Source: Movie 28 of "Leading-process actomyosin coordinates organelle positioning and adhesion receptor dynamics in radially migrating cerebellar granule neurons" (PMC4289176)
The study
The authors film cerebellar granule neurons from postnatal day 7 mice, cultured with glia and migrating along glial fibres, to study the actin cytoskeleton, organelle position and cell adhesions.

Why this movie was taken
It is a computed plot of a spinning-disk confocal sequence of an untreated neuron expressing RFP-Lifeact (dynamic F-actin) and Cadm3-pHluorin (an adhesion receptor; pHluorin fluoresces only at neutral pH, so it reports receptor at the cell surface). The view is a tilted 3D box. The grey line approximates the direction of migration; black bars are selected planes orthogonal to it, with cross-sections of the segmented cell. Curves above the line give fluorescence along the cell: red, RFP-Lifeact; green, Cadm3-pHluorin. The plotted line is at upper left; other cells are in view. What the dark red spots in the grey rendering represent is not stated. The source sequence was probably taken every 3 min for 1 h 45 min, but this file has only 6 frames, so its frame interval is unsure. No clock or scale bar is visible.

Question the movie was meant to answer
How are surface Cadm3 and F-actin distributed along the neuron relative to each other over time?

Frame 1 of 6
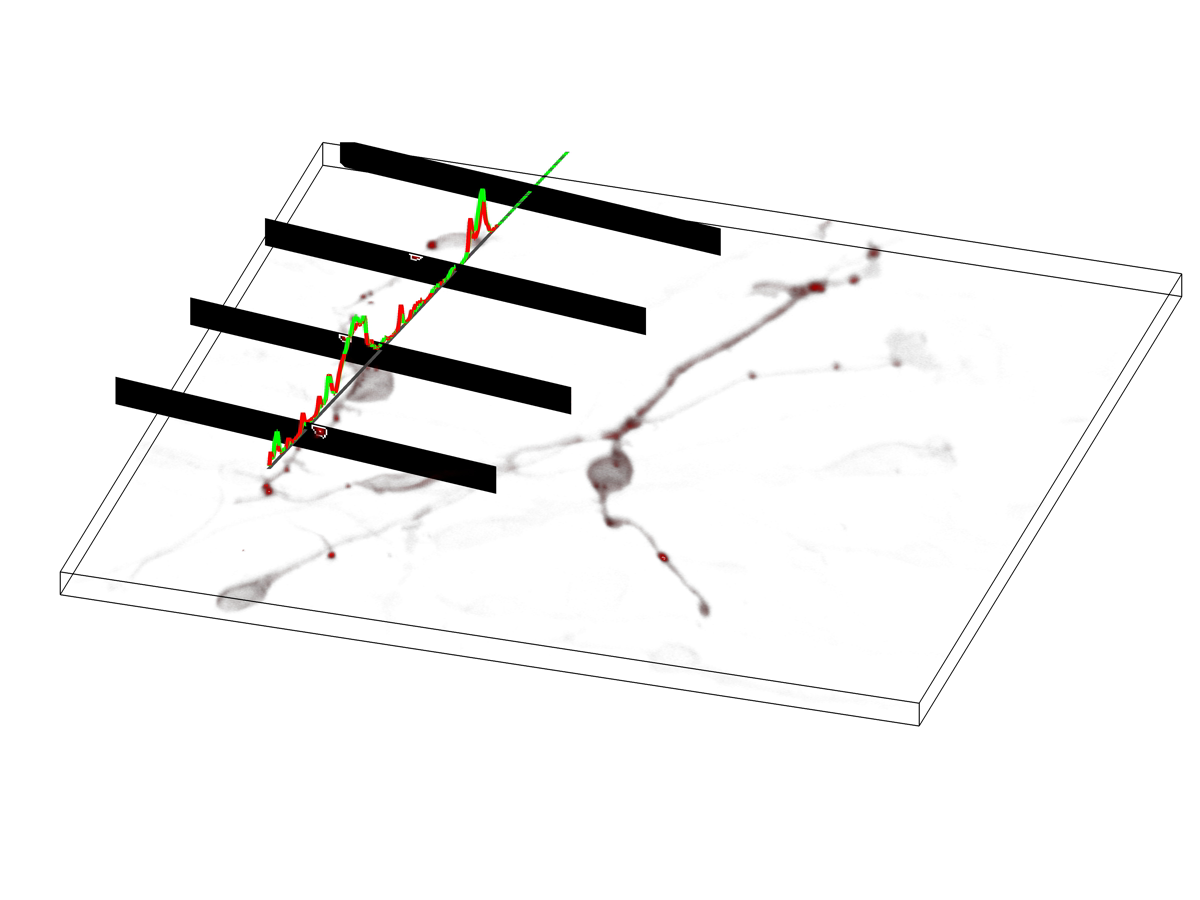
A cerebellar granule neuron in culture migrates along glial fibres by extending a thin leading process and then drawing its soma forward in steps. Work on these neurons suggests that actomyosin in the leading process helps pull the soma (PMC7490296), and that this pull needs anchorage from adhesion receptors. Cadm3, an immunoglobulin-family receptor, is a candidate. Its pHluorin tag lights up only at neutral pH, so it reports receptor exposed at the surface rather than in acidic vesicles, while RFP-Lifeact marks F-actin.

At the start, the plotted neuron has a rounded soma with thin, beaded processes, and both molecules rise in a broad peak around it. The source images of the same cell suggest that the plot's two curve labels are exchanged: the small sharp peak on the far process, labelled F-actin, lies over surface-Cadm3 puncta about 20 µm from the soma, and the broad somatic excess labelled Cadm3 follows F-actin. I name the molecules on that reading. F-actin is then concentrated at the soma edge facing the far process and in spiky protrusions at that process base, while Cadm3 sits in discrete puncta. On the opposite side, small peaks of the two partly alternate. Farther out, both curves rise sharply near a cell-like structure that may contribute to them. Membrane thickness could inflate the somatic signal. The grey rendering also follows Cadm3 more closely than F-actin, so its dense spots are probably receptor-rich. One frame cannot show which process leads.

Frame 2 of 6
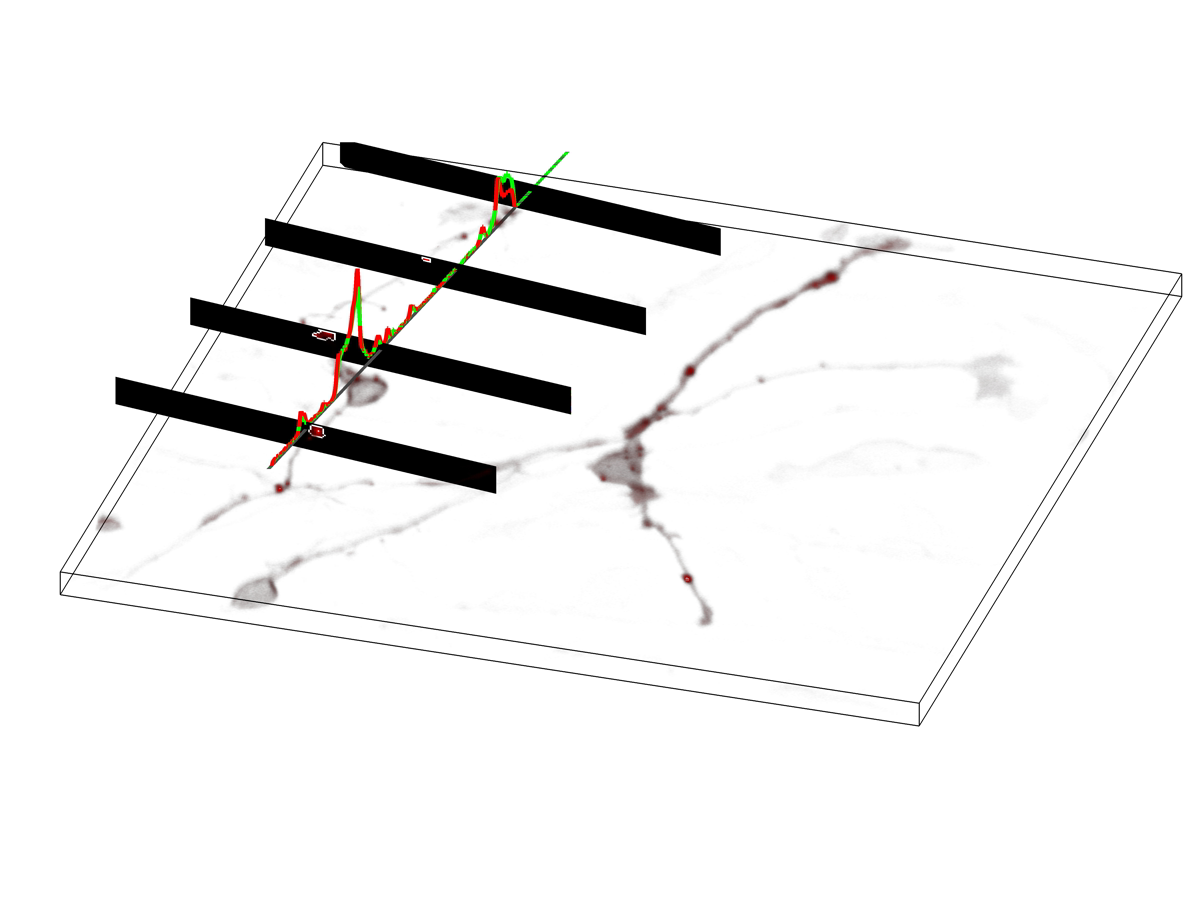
The plotted neuron has gathered surface Cadm3 where its soma meets the far process without carrying the cell body forward. About 27 min after the first frame, by matching to the source sequence, the soma centre has not advanced. The broad somatic peak is now tall and narrow, and its summit lies over bright Cadm3 patches at the junction, with dense F-actin in the same place, so the two coincide closely here. The summit is labelled F-actin, but on the exchanged-label reading it is Cadm3. The soma tapers into a thickened process base rich in F-actin. That may be the start of a proximal swelling, or local actomyosin contraction in front of the soma, where myosin II gathers in granule neurons (PMC7490296). Myosin and force are not measured here, and folded membrane could raise both signals.

In the process on the opposite side, most of the small alternating peaks have flattened, leaving one probably Cadm3-rich peak. Receptor and actin patches there may be short-lived, but rescaling of the plot could exaggerate the loss. The distant peak has shifted farther from the soma along with the cell-like structure beneath it, which supports a contribution from that structure.

Nearby, the multipolar neuron's soma has become angular, drawn out between its processes.

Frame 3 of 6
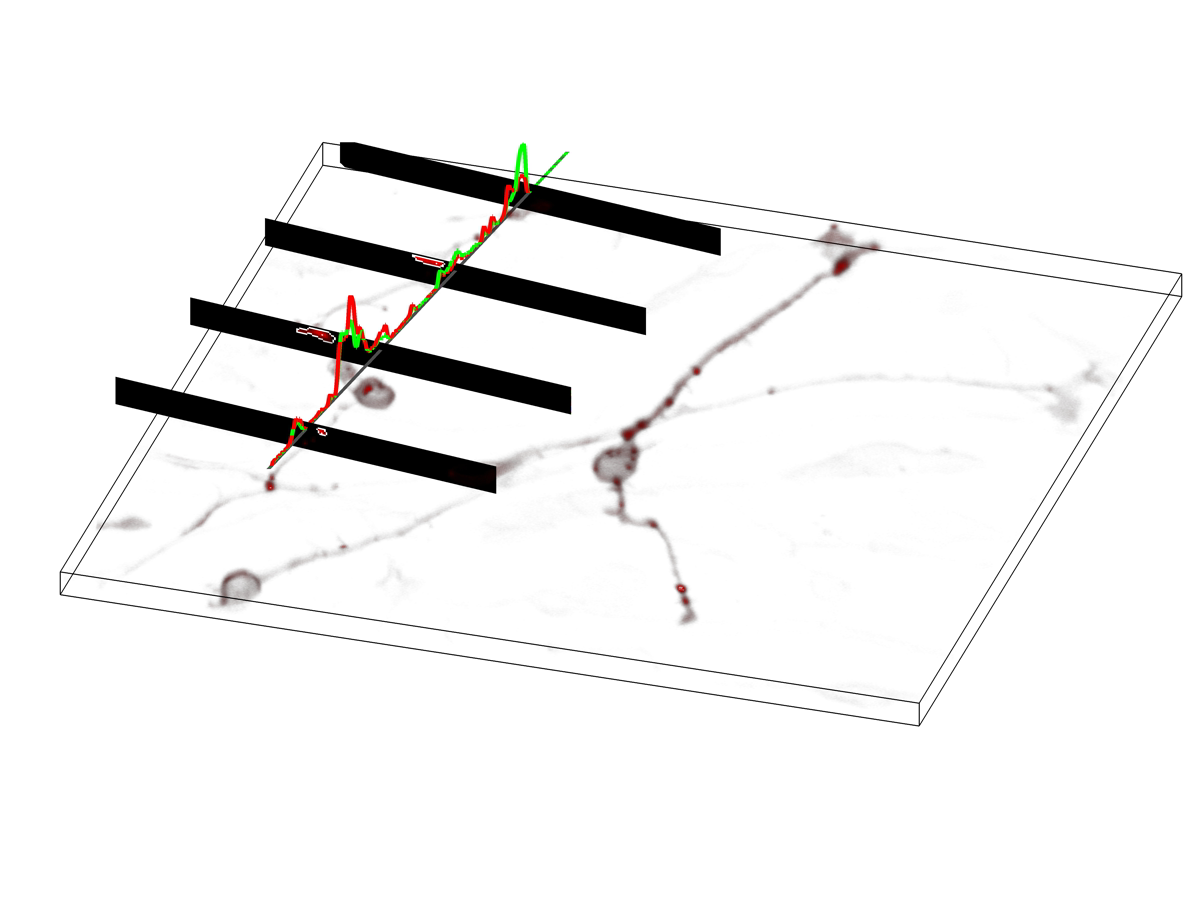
The plotted neuron has separated a swelling of its proximal process from a rounded soma that has not advanced. A small bulge now sits just beside the cell body, and in the source images, about 9 min after the previous frame, it is F-actin-rich and joined to the soma by only a thin neck. In other work a swelling of this kind precedes somal translocation, as the centrosome moves into it (PMC7490296); no organelle is labelled here. It also points to this process as the leading one.

Surface Cadm3 has collected in one bright patch at the pole of the soma facing the swelling, with less F-actin beside it. That patch lies under the tall narrow curve, which is labelled F-actin but reads better as Cadm3, so receptor and actin have become partly separate: adhesion receptor on the soma's front, actin in the swelling. Farther out, the process cross-section widens where the source shows a spread, F-actin-rich expansion with little Cadm3, perhaps exploratory protrusion. The terminal peak has moved on to the end of the measured line and may belong to the process tip or to another cell.

Nearby, the multipolar neuron's soma is round again, so its angular shape was brief.

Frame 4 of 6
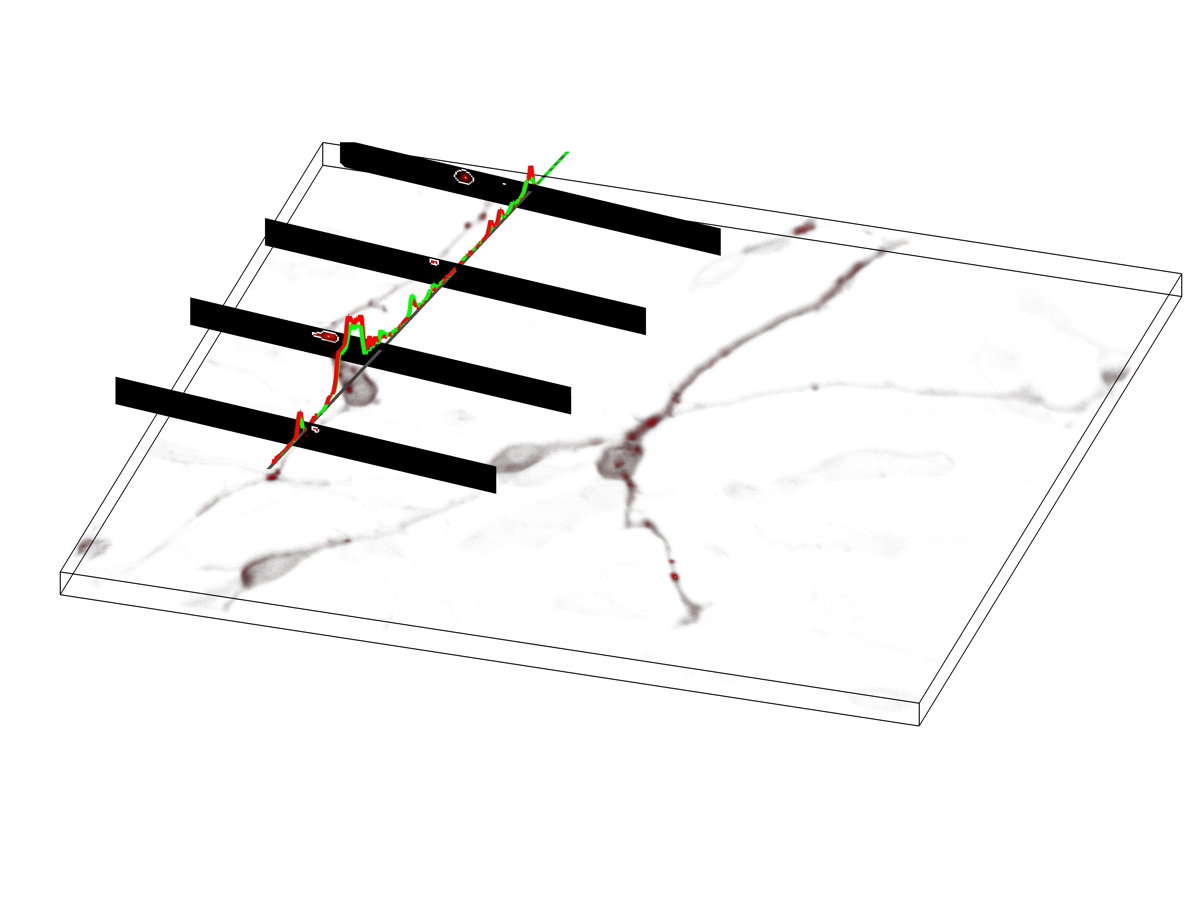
The plotted neuron has rejoined its soma to the proximal swelling: the cell body now tapers broadly into the leading process, with no thin neck between them. About 18 min after the previous frame its centre has advanced by only 1-2 µm, near the measurement error. F-actin and surface Cadm3 again share one domain there, a broad, double-topped peak in which both curves rise almost together. In the source images the bright Cadm3 patch now lies within the front half of the soma, beside dense F-actin. Coincidence at the soma therefore recurs rather than marking one brief event. Renewed tension from the process base could have drawn the soma out, although the shape change could also thicken the membrane signal.

Along the leading process two small peaks fall on spiky F-actin bursts with little Cadm3, so away from the soma the two remain only partly matched. The plot labels these peaks Cadm3, but the source images favour F-actin. At the far end the tall peak has collapsed. The terminal structure has probably moved past the measured line, leaving a thin, beaded process, so this need not mean that receptor was internalised or actin lost.

Nearby, one formerly round neuron has become spindle-shaped, and another spindle-shaped soma now lies close to the multipolar neuron, whose own soma stays put.

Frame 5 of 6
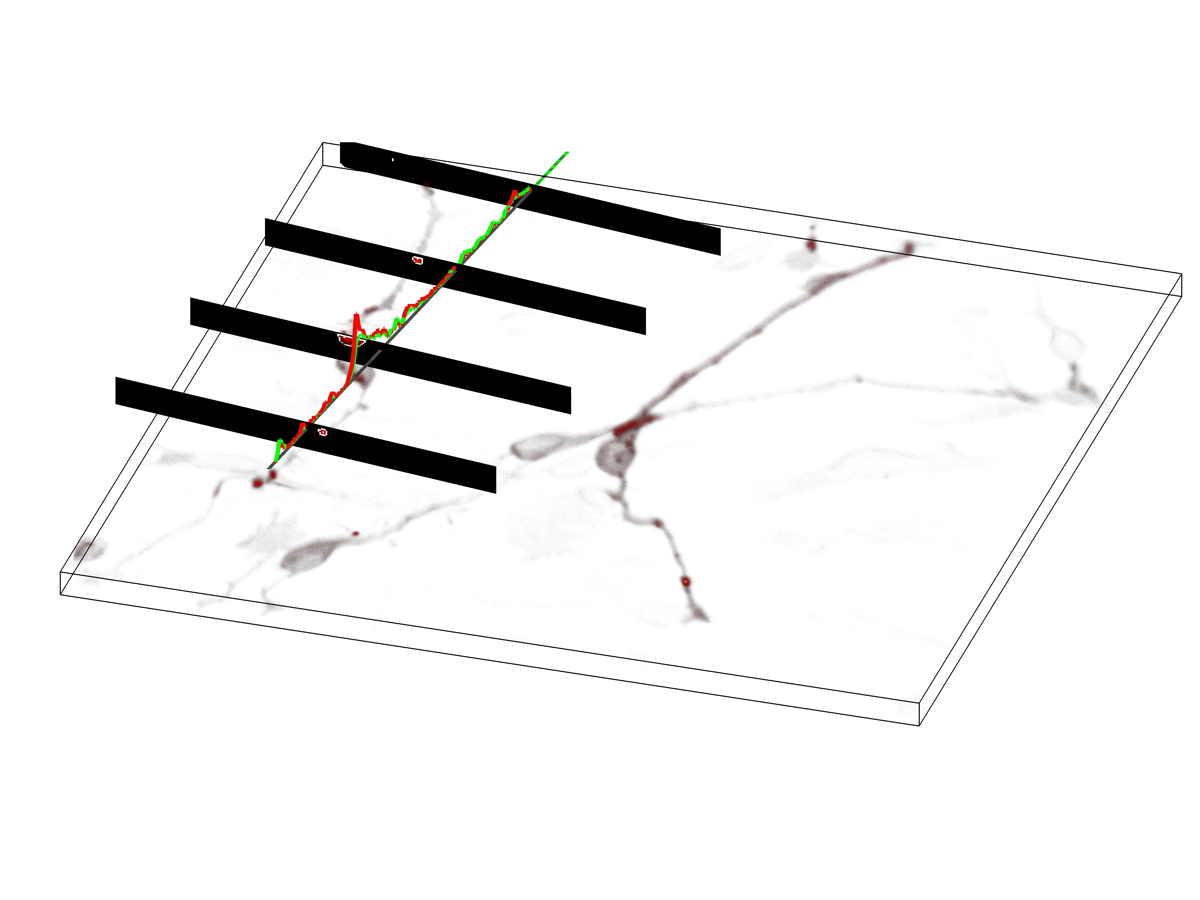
The plotted neuron's soma has entered the leading process. It has advanced about 9 µm in roughly 24 min, stretched into a long spindle filling what was the swelling, while a thin trailing process shows behind. More of the cell body lies in the orthogonal plane just ahead, where the cross-section is wider, and the rear edge of the somatic signal has shifted forward.

The single spike near the rear of this signal lies over a bright surface-Cadm3 patch, with F-actin raised less strongly in the same place. The spike is labelled F-actin, but the source images favour Cadm3. The receptor patch that sat on the soma's front has apparently ended up at its rear as the cell body slid past it. Rear F-actin therefore gives little support here for contraction pushing from behind. That fits granule neurons in other work, which do not accumulate F-actin behind the nucleus and seem to be pulled by actomyosin in front (PMC7490296). Neither force nor myosin is measured. Ahead of the soma, the source shows dense F-actin, short protrusions and Cadm3 puncta at the process base. Farther out, the process has swung off the line, so the distal curves are weak evidence.

Nearby, the spindle-shaped neuron has advanced along its process, and another moves toward the multipolar neuron, whose soma stays put while the dense, probably Cadm3-rich patch at its process base lengthens.

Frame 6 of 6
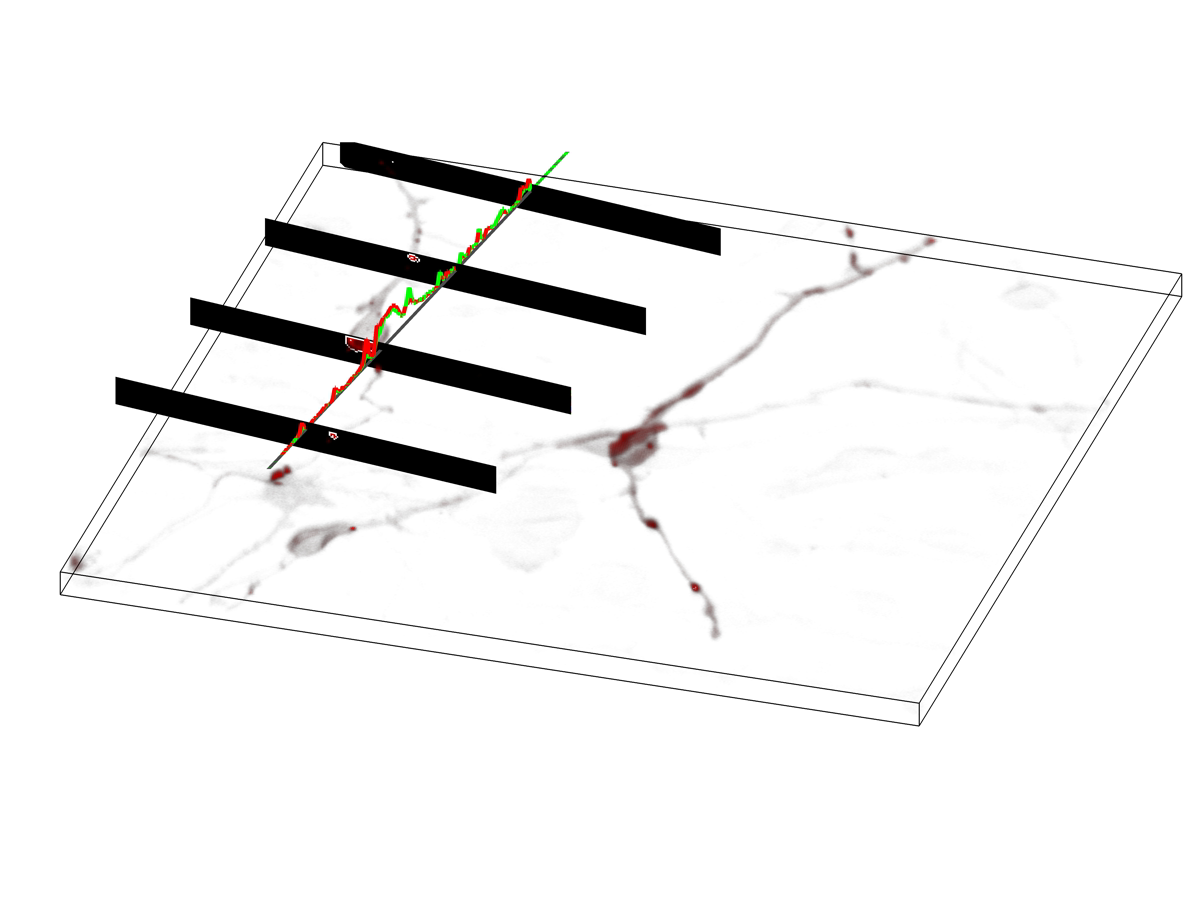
The plotted neuron has carried its soma farther into the leading process, by about another 11 µm in roughly 27 min. Most of the cell body now lies ahead of the plane it straddled before, and a thin, kinked trailing process with a dense spot remains behind it.

Surface Cadm3 and F-actin have now parted along the axis of migration. The dense spot on the trailing process is rich in Cadm3 with little F-actin, and it gives the small spike at the rear. The soma has left it behind, as an adhesion that held on or as a receptor-rich membrane remnant. Over the advanced cell body both curves rise together at modest height. Just ahead, at the base of the leading process, a separate peak falls on a strong F-actin burst with side protrusions and much less Cadm3. The plot labels the rear spike F-actin and the front peak Cadm3, but the source images support the reverse. Actin in front and receptor behind would fit pulling from the leading process while a rear contact is being left, but neither traction nor adhesion strength is measured. Overlap at the soma therefore recurs, while the strongest peaks do not match.

Nearby, the approaching neuron has reached the multipolar cell, so the dense region there may now combine both cells' signals.

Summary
Granule neurons are thought to migrate by extending a leading process, anchoring it through adhesion receptors and using actomyosin to move the soma. Here the plotted neuron swelled its proximal leading process before carrying its soma into it. Matching to the source sequence puts the six frames at about 0, 27, 36, 54, 78 and 105 min, so the intervals are unequal. It also suggests that the two curve labels are exchanged, and the molecules are named on that reading. In frame 1 the soma was round, with F-actin dense on its front and surface Cadm3 in puncta. In frame 2 Cadm3 gathered in a sharp peak where the soma meets the process, over dense F-actin, without advance. In frame 3 an F-actin-rich swelling was joined to a rounded soma by only a thin neck, and Cadm3 formed a bright patch on the soma's front. In frame 4 soma and swelling had rejoined and both molecules rose together. The soma then advanced about 9 µm by frame 5 and 11 µm more by frame 6. The Cadm3 patch came to lie at its rear and a Cadm3-rich spot stayed on the trailing process, while F-actin was strong at the base of the leading process. Pulling from in front plausibly drove this, but neither force nor adhesion strength was measured.

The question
The movie answers partly. Surface Cadm3 and F-actin share a domain at the soma, most closely in frames 2 and 4 and at modest height along the advanced cell body in frame 6. Their strongest peaks are not locked together: Cadm3 forms compact patches, while F-actin fills the proximal process, the swelling and side protrusions. In frame 6 they are clearly apart, with Cadm3 behind and F-actin ahead. Taken literally, the plot's labels would reverse these peak assignments, but the source images contradict the labels in every frame. Along the processes, overlap is partial and changing. The distal signals are hardest to assign, since the process leaves the line and another structure may contribute. Six frames, one cell, possible rescaling and uncorrected membrane thickness leave cause open.

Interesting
1. A bright Cadm3 patch lay at the soma's front in frame 3, within it in frame 4, at its rear in frame 5 and on the trailing process in frame 6. It shifted only about 6 µm while the soma moved about 20 µm, so the cell may slide past a contact that holds. The positions are fairly sure; that it is one lasting adhesion is less so. Photoconverting the patch, with imaging of substrate forces, would test it.

2. The multipolar neuron became angular in frame 2 and was round again in frame 3, with little net soma movement. Its opposing processes may balance tension, so contraction deforms the soma without carrying it. Shape change: fairly sure; cause: a guess. Cutting one process with a laser while imaging myosin would test it.

3. A dense, probably Cadm3-rich patch at that neuron's process base lengthened by frame 5, before the approaching neuron's soma arrived in frame 6. The neighbour's process may already have made contact there. Moderately sure of the sequence, unsure of contact. Labelling the two cells differently, with Cadm3-pHluorin in one, would show whether receptor gathers at their interface.

4. The plotted neuron's distal process swung sideways between frames 4 and 5, and its proximal bend straightened as the soma advanced. Anchorage may be concentrated at a few points, with tension straightening the stretch between. Moderate confidence in the movement, low in the cause. Traction microscopy or imaging of substrate contacts, with and without Cadm3, would test this.

